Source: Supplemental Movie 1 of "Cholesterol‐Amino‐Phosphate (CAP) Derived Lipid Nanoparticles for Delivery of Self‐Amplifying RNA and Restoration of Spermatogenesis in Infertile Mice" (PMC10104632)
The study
The authors make lipid nanoparticles (CAP2-4 LNPs) carrying self-amplifying RNA that encodes the meiotic recombinase Dmc1, and inject them through the rete testis into the seminiferous tubules of Dmc1 knockout mice (8–10 weeks old), whose germ cells normally arrest in early prophase I.

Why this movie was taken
It is part of the functional tests after treatment. The cauda epididymis was minced in Human Tubal Fluid medium and kept at 37 °C for 20 min so that its contents were released. The caption gives no details; from the text, the sample is most likely from a treated knockout mouse, collected around day 10, but neither point is stated for this movie. Single panel, grey transmitted light, no fluorescent marker. The blue arrows were added by the authors and are not part of the sample. The larger rounded and elongated bodies near the bottom are not identified. No clock is printed and the frame interval is not given. Scale bar 1000 µm.

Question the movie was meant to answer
What is present in the released suspension, and does anything in it move by itself, and if so along what kind of path?

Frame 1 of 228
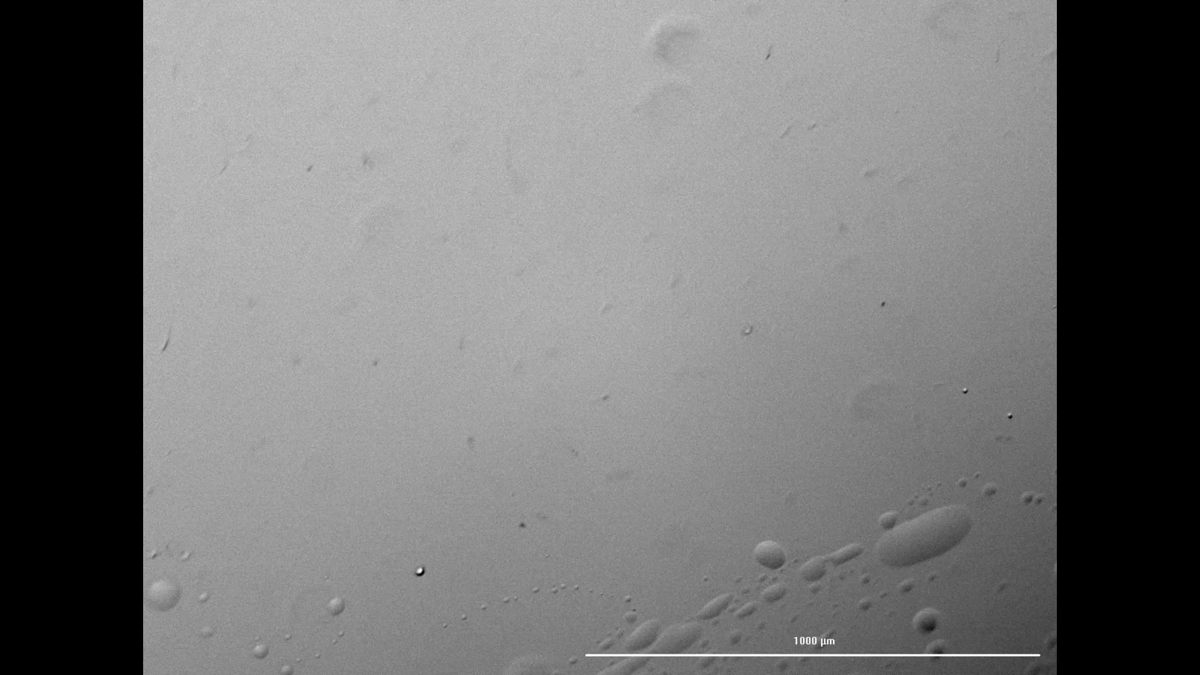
The suspension is fluid released from the cauda epididymis, the duct where mouse sperm are normally stored, nearly quiescent, until dilution into a bicarbonate- and calcium-containing medium activates the flagellum. Dynein motors then bend the axoneme, and the beating tail drives the cell forward.

In Dmc1 knockouts that supply is cut off far upstream. Spermatocytes without this recombinase cannot repair their meiotic double-strand breaks using the homologous chromosome, so they arrest in prophase I and die, and the cauda should hold no sperm. If the sample is from a treated knockout, self-propelled cells would suggest that some germ cells got past the block. The likely day-10 timing makes this a demanding test, because spermiogenesis alone takes about two weeks and epididymal maturation about another week (PMC12557808).

The fluid now holds sparse, scattered material: compact particles that could be round cells or debris, and a few slender, slightly curved bodies. Most show only about 40–60 µm, but the longest, near the left edge, spans about 90 µm. Those are sperm candidates, although a mouse sperm is about 120 µm long and its thin tail would barely resolve at this magnification. The smooth, much larger bodies are probably fat droplets or bubbles from mincing. One frame cannot show motility; self-propulsion must be separated from shared drift.

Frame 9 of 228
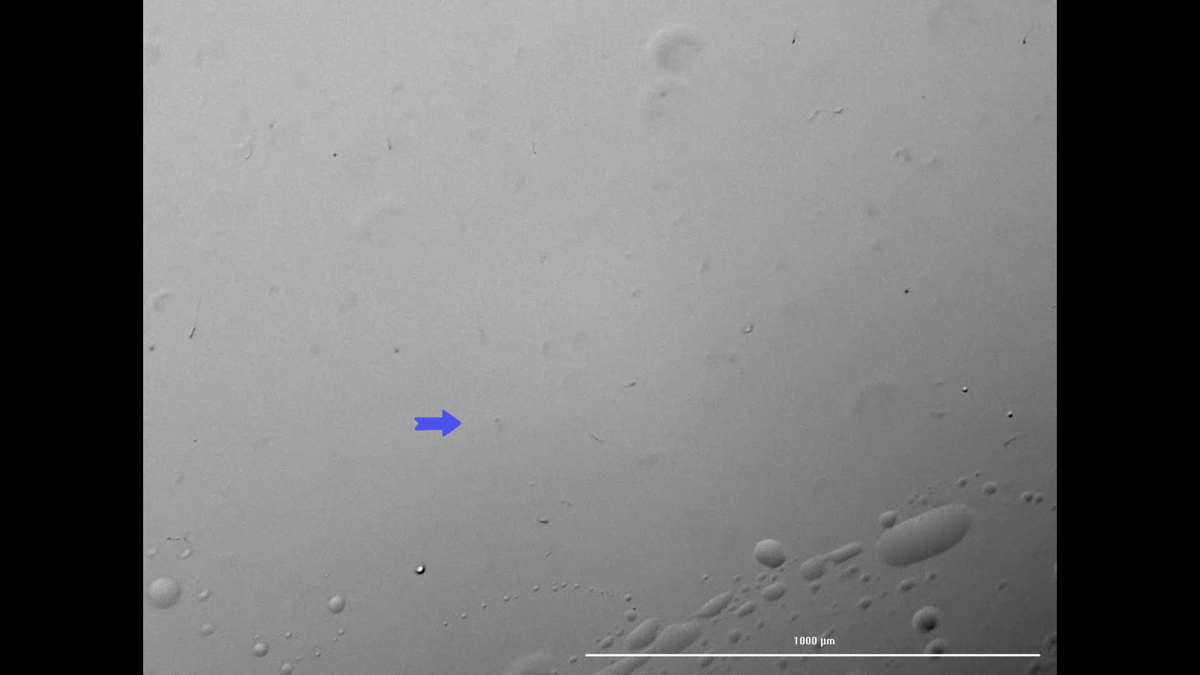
The cells in this suspension are now recognisably sperm, but nothing yet shows that they swim. Several of the slender bodies resolve into a small dense head with a thin trailing filament. In the clearest, near the left edge, head and tail together span about 90 µm, close to a mouse sperm, and other filaments are bent or curved. If this is a treated knockout, germ cells with flagella lie beyond the prophase I arrest.

Nothing moves up to frame 8, most likely because one image is repeated, so that stillness does not mean quiescent sperm. At frame 9, sperm and compact particles alike have shifted about 50–75 µm the same way, while the droplets and a few bright particles, probably stuck to the glass, stay put. That is passive transport by flow. The arrowed body travels with its neighbours, and its extra displacement of roughly 15 µm is too little, in a current this strong, to credit to flagellar beating.

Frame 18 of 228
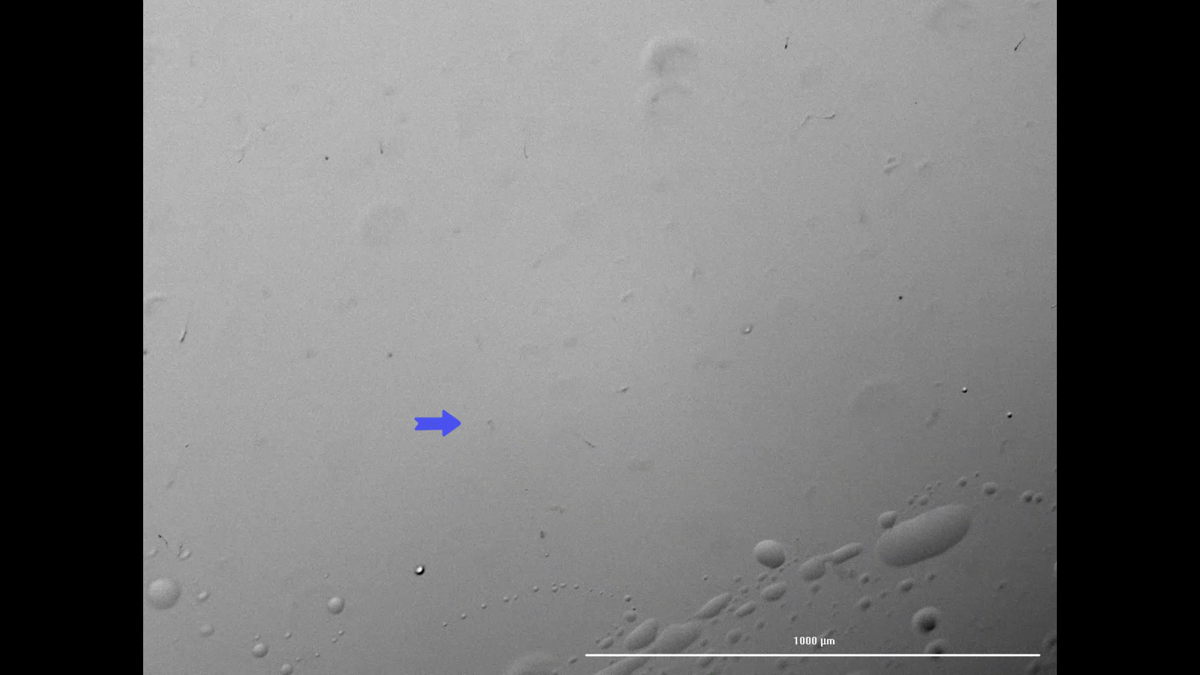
One body now breaks from the shared drift, the first hint that something in the suspension moves by itself. Most sperm and compact particles, including the arrowed one, shift only about 15–20 µm together, while the droplets and stuck particles stay fixed. The elongated body well below the arrowed one instead moves about 25 µm relative to its drifting neighbours and swings from lying crosswise to looking short and upright.

A beating flagellum could do this, since bending waves push and turn a sperm at once. However, this body shows no clear tail, so a cell or fragment tumbling in local flow remains possible, and one step cannot define a path. At lower left, a slender filament also changes its angle, perhaps from a beat or passive rotation.

The whole change comes in one jump at frame 16, so the still stretches on either side are most likely repeated images rather than sperm pausing.

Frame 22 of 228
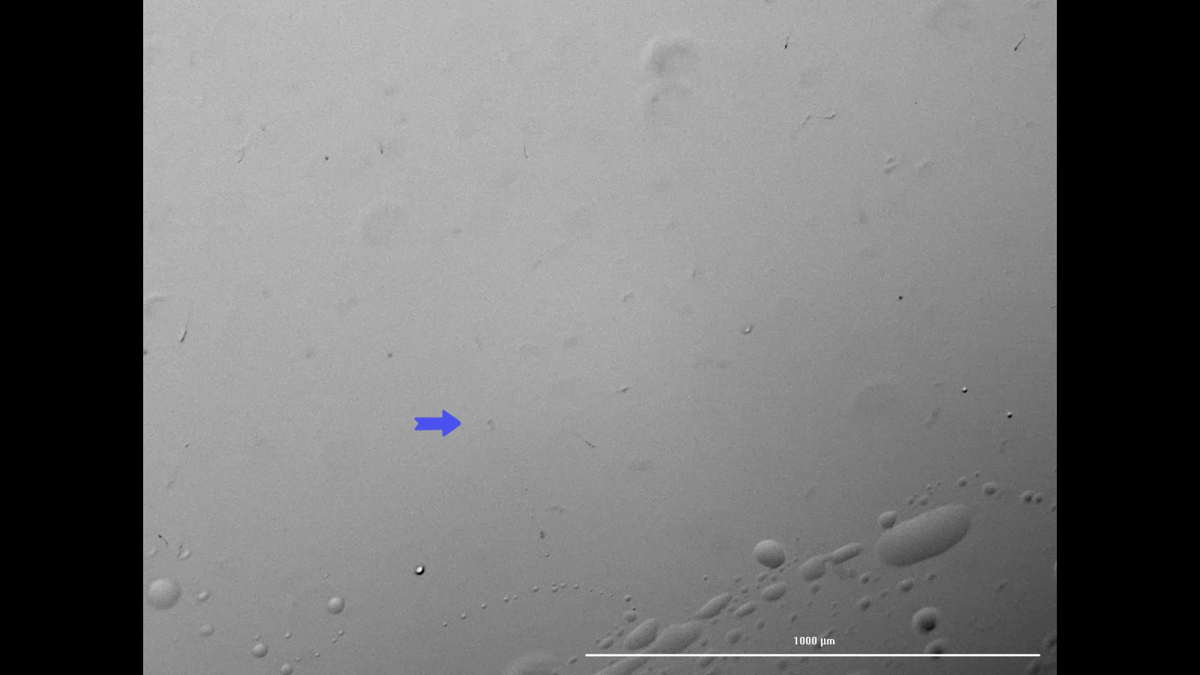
Neither the sperm nor the fluid around them visibly changes over this interval. The arrowed body, the tailed cells and the elongated body that broke from the drift all keep the same position and posture, and even the shared flow appears to stop. Drifting fluid would be unlikely to halt everywhere at once and leave every filament in the same bend, so this is most likely the same image repeated, and says nothing about whether the flagella are beating.

With jumps only at frames 8–9 and 15–17, the sample seems to be seen afresh about once every seven or eight frames. Mouse sperm flagella typically beat several times per second, so if those fresh views are far apart in real time, individual bending waves will be missed. Motility would then have to be judged from displacement relative to drifting neighbours, repeated over several steps. The elongated body has shown only one such step, so its self-propulsion remains unproven.

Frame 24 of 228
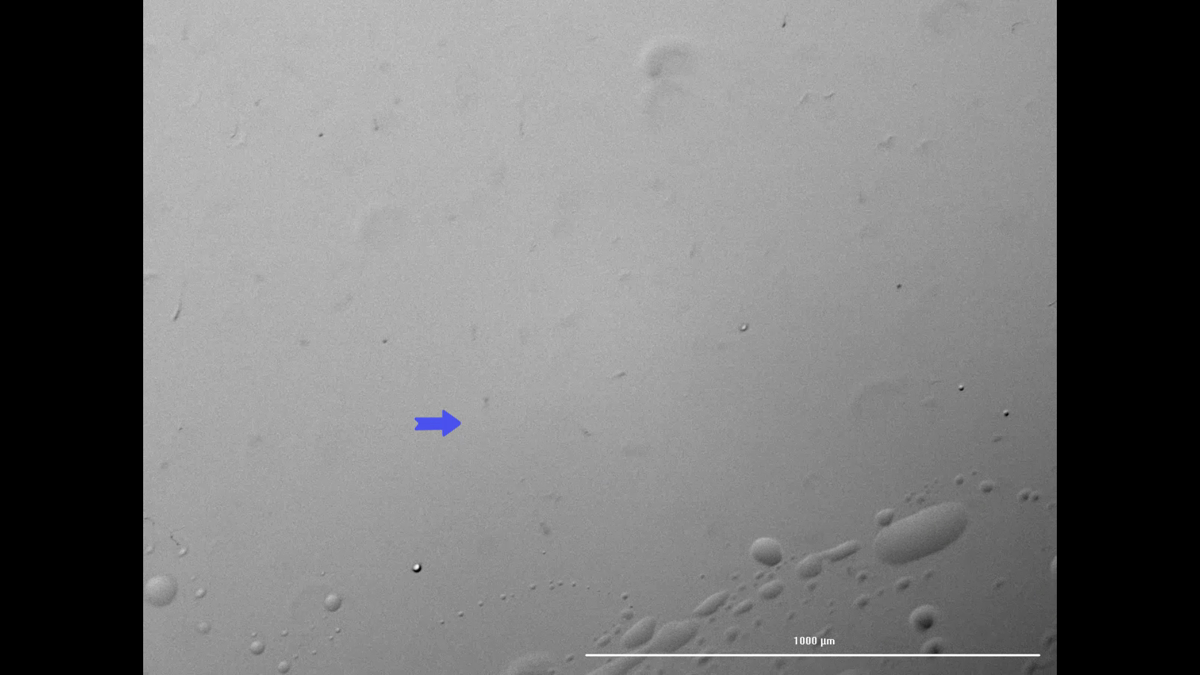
The arrowed cell now begins to look self-propelled, because it outruns the fluid carrying it. The whole field, droplets and stuck particles included, shifts about 8 µm, probably stage or image movement. Beyond that, flow carries free cells and particles up to about 45 µm far from the droplets but only about 25–30 µm at the arrowed cell's level. That cell covers about 45 µm, some 15–20 µm more than nearby bodies, and changes from a curled to a short, upright profile. Flagellar thrust could explain both, but so could a faster fluid layer at a different depth.

The elongated body below it also departs from the drift again, by about 15 µm, and tilts. Elsewhere, the tailed cell at upper right goes from straight to hooked, and the lower-left filament looks more extended. Flagellar bending is plausible, though passive rolling can change a filament's projected shape. This fresh view fits the seven-to-eight-frame rhythm, and neither path is yet established.

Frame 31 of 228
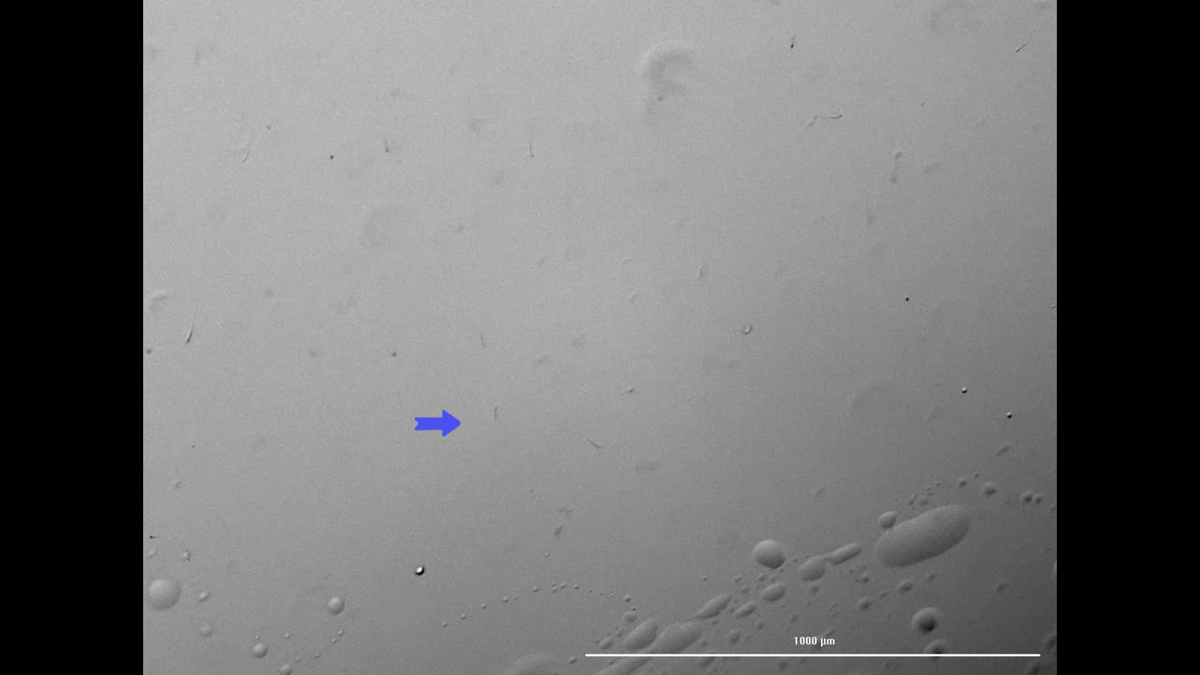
Some tailed cells change the bend of their flagella, but the arrowed cell no longer outruns the flow. Measured against the droplets, it moves about 25–30 µm, like the free material around it, so its extra advance last time is not yet sustained progressive swimming. It does change from short to longer and upright, which a bending tail or passive rolling could produce.

The tailed cell at the upper-right edge has gone from straight to hooked and now back to nearly straight. Reversible bending is what dynein-driven beating would give, although rotation or the slight change in focus could also expose more of a thin tail. Below it, what had looked like one curled body now has two dense ends about 50 µm apart. It could be one cell unrolling, or two cells that had been lying together and are moving apart.

The elongated body below the arrow again departs from the drift, by roughly 15–20 µm, and tilts the other way; repeated over successive views, this favours active movement, but without a clear tail it cannot be called a swimming sperm.

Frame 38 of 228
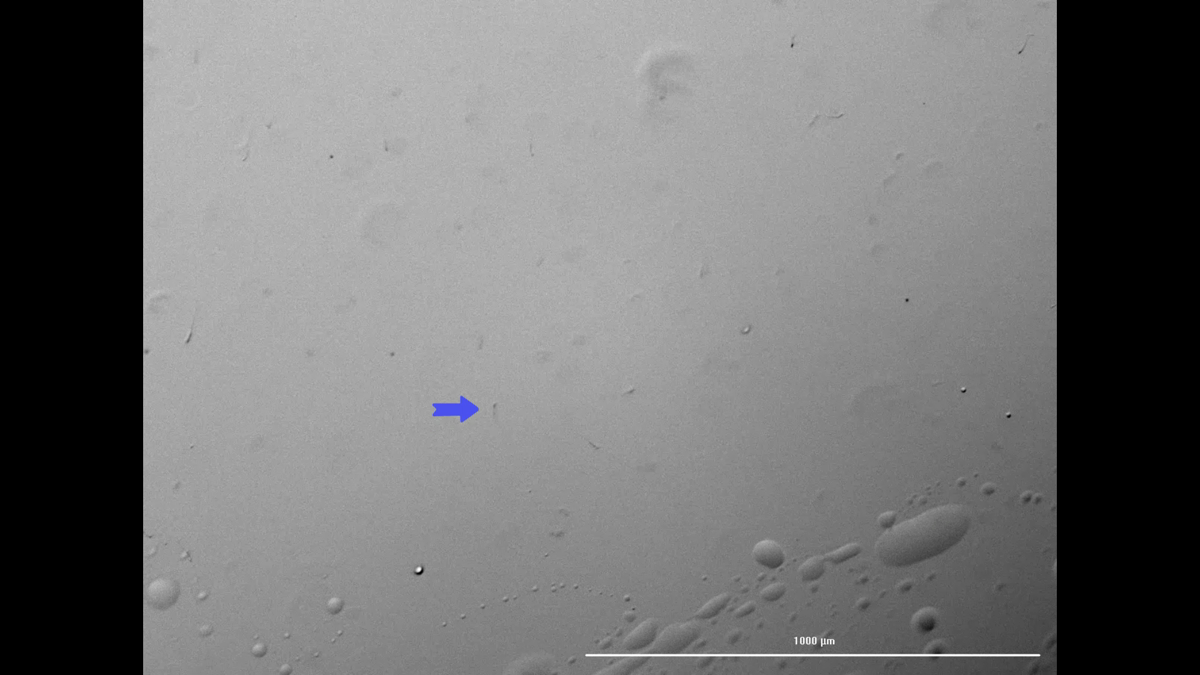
Flow has almost died away, yet some of the cells still change posture, which makes active bending more likely than tumbling in a current. Free particles shift only about 2–7 µm against fixed droplets. The arrowed cell moves about 10 µm away from the droplets, some 10 µm more than the material beside it, in the same direction as its earlier extra advance; a change of posture could account for part of so small a step, and the arrow's larger jump is annotation.

The arrowed cell now has a denser upper end with a faint strand below, probably a head and tail. The elongated body below it moves less than 10 µm but swings from tilted to nearly crosswise. The cell at the upper-right edge bends again after straightening. The two bodies below that cell are now clearly separate: one keeps its compact shape, while the other tilts and lies about 60 µm from it. Dynein-driven beating would fit these changes, although rolling could also explain a change of profile. The tailed cell near the left edge barely changes, so any activity is not shared by all cells.

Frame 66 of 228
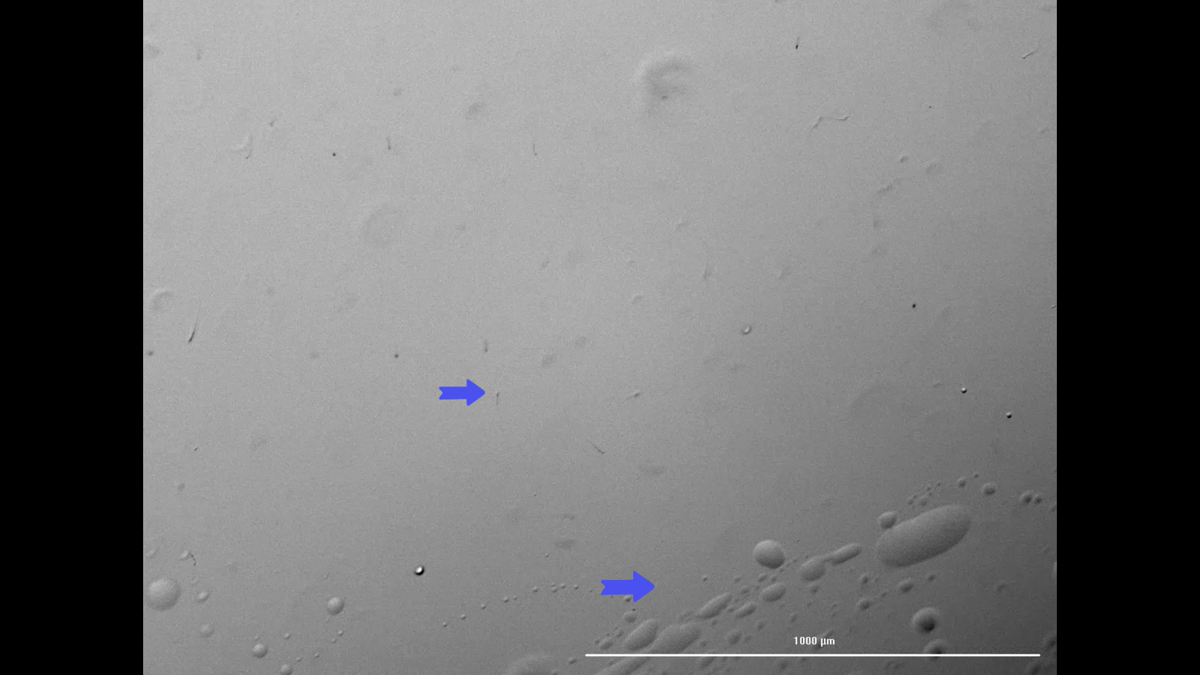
The arrowed cell now gives the best evidence so far of a sperm swimming under its own power. Over three fresh views it moves away from the droplets with its denser, probable head end leading, while its neighbours on either side end up slightly toward the droplets. Relative to them it gains about 30–35 µm. Its faint tail curves and then straightens, as dynein-driven bending would produce. A separate fluid layer carrying this cell alone, head first, is possible but less likely. The path is short and nearly straight, under half a sperm length, so its longer course is unknown.

The elongated body below swings from crosswise to upright and back with little net progress, so it turns rather than travels. At upper right, the edge cell changes its bend, while the more flexible of the two separated bodies changes shape at every view and drifts farther from its compact partner, from about 60 to nearly 80 µm; it may be a third moving cell. The left-edge cell only drifts.

The stillness at the end is a repeated image while a second arrow is added. Beyond its tip, only a faint, blurred smudge against the droplet edge can be made out, too poor to call a cell.

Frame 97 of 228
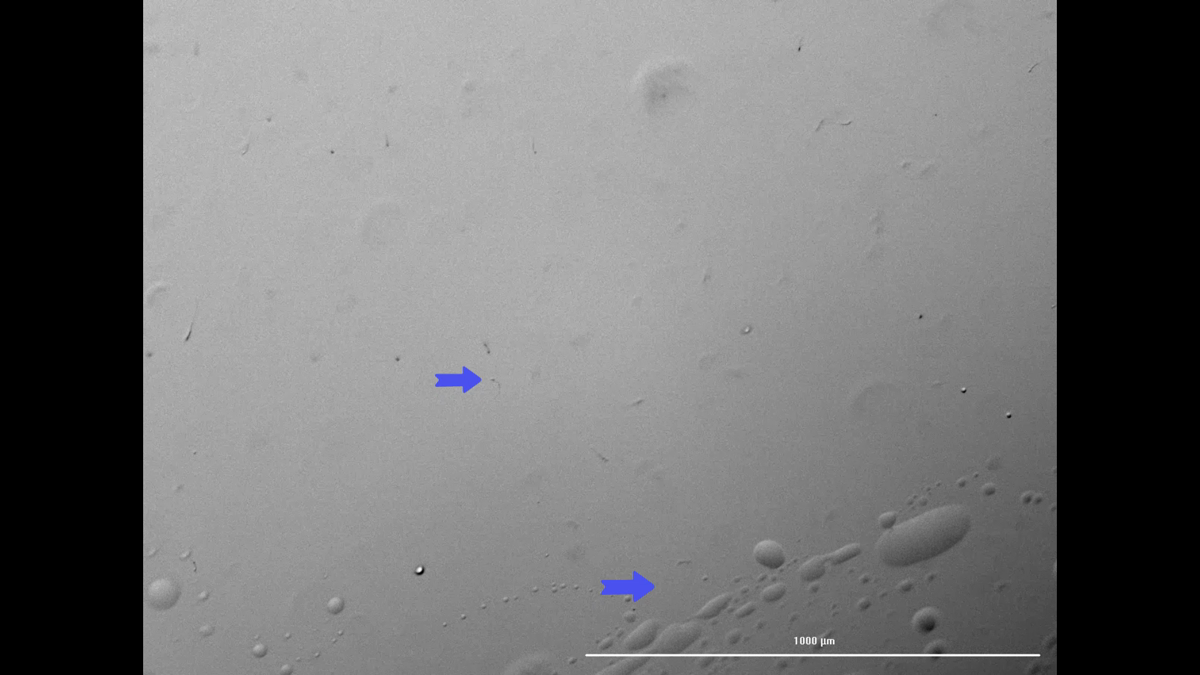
The second arrow's cell comes out from beside the droplets in this interval and swims. First a faint smudge against the droplet edge, it becomes a dense, compact body by frame 75 and then travels about 65 µm away from the droplets by frame 97. Nearby free bodies drift nearly 20 µm the other way, so it gains almost 80 µm on them. Its profile changes from compact to upright to crosswise, as a beating or rolling cell would, but no full tail is resolved.

The first arrowed cell also keeps swimming against the drift, so self-propulsion is now the best reading for it. It advances about 35 µm, gaining roughly 35–50 µm on nearby material. It stays head-first while its tail goes from straight to hooked, and by the end the head points partly sideways, its path veering slightly to that side. Asymmetric dynein-driven bending would steer a sperm like this, although rolling could exaggerate the hook. The cell just above it shows a denser end and tilts, but drifts with the fluid.

At upper right, the unarrowed flexible body moves steadily away from its compact partner, from nearly 80 to about 135 µm, while bodies on both sides simply drift. It is probably a third motile cell. The left-edge tailed cell hardly changes; motility differs between cells.

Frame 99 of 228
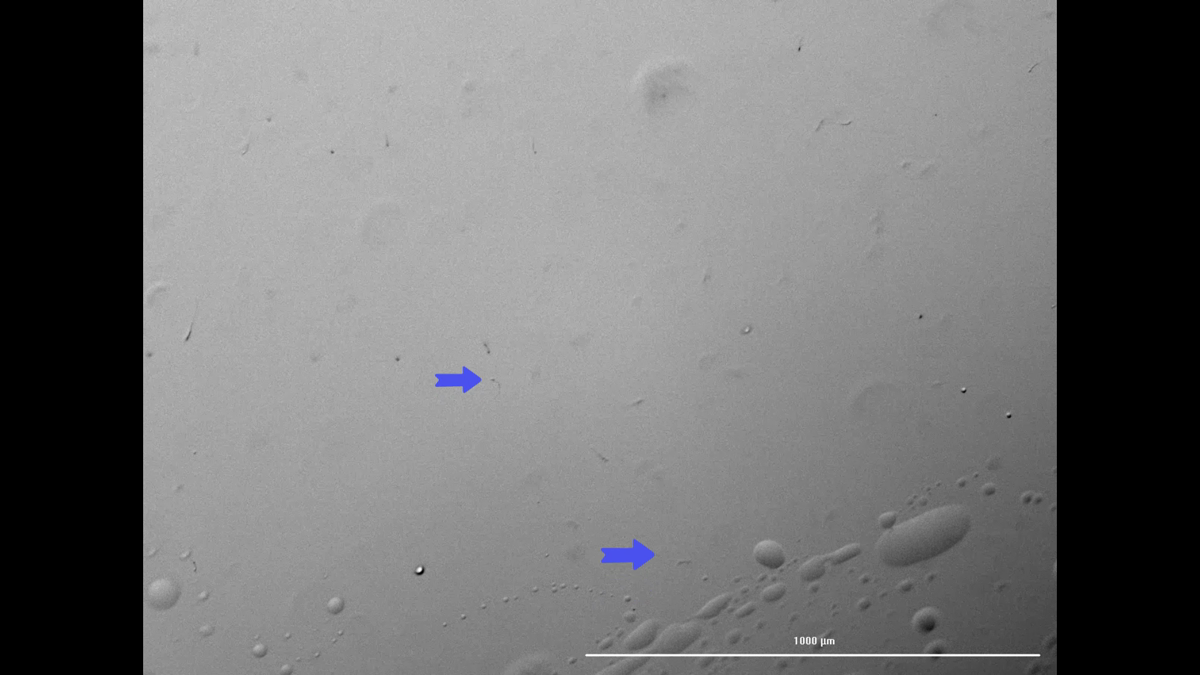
Neither the sperm nor the fluid visibly changes here. The first arrowed cell keeps the same hooked tail and sideways-pointing head, its neighbours hold their postures, and drift is absent, so this is most likely one repeated image rather than a pause in swimming.

Only the second arrow has moved, catching up with the cell's earlier advance from the droplets, so the authors evidently are following that same cell. About 35 µm of it is visible, slightly bent and with one end turned down. That is near the combined length of a mouse sperm's head and its mitochondria-packed midpiece, so the thinner rest of the tail may simply be unresolved. A fragment would look similar at rest, but a fragment would not have left the droplets against the drift. The droplets stay fixed and remain a good reference for its further course.

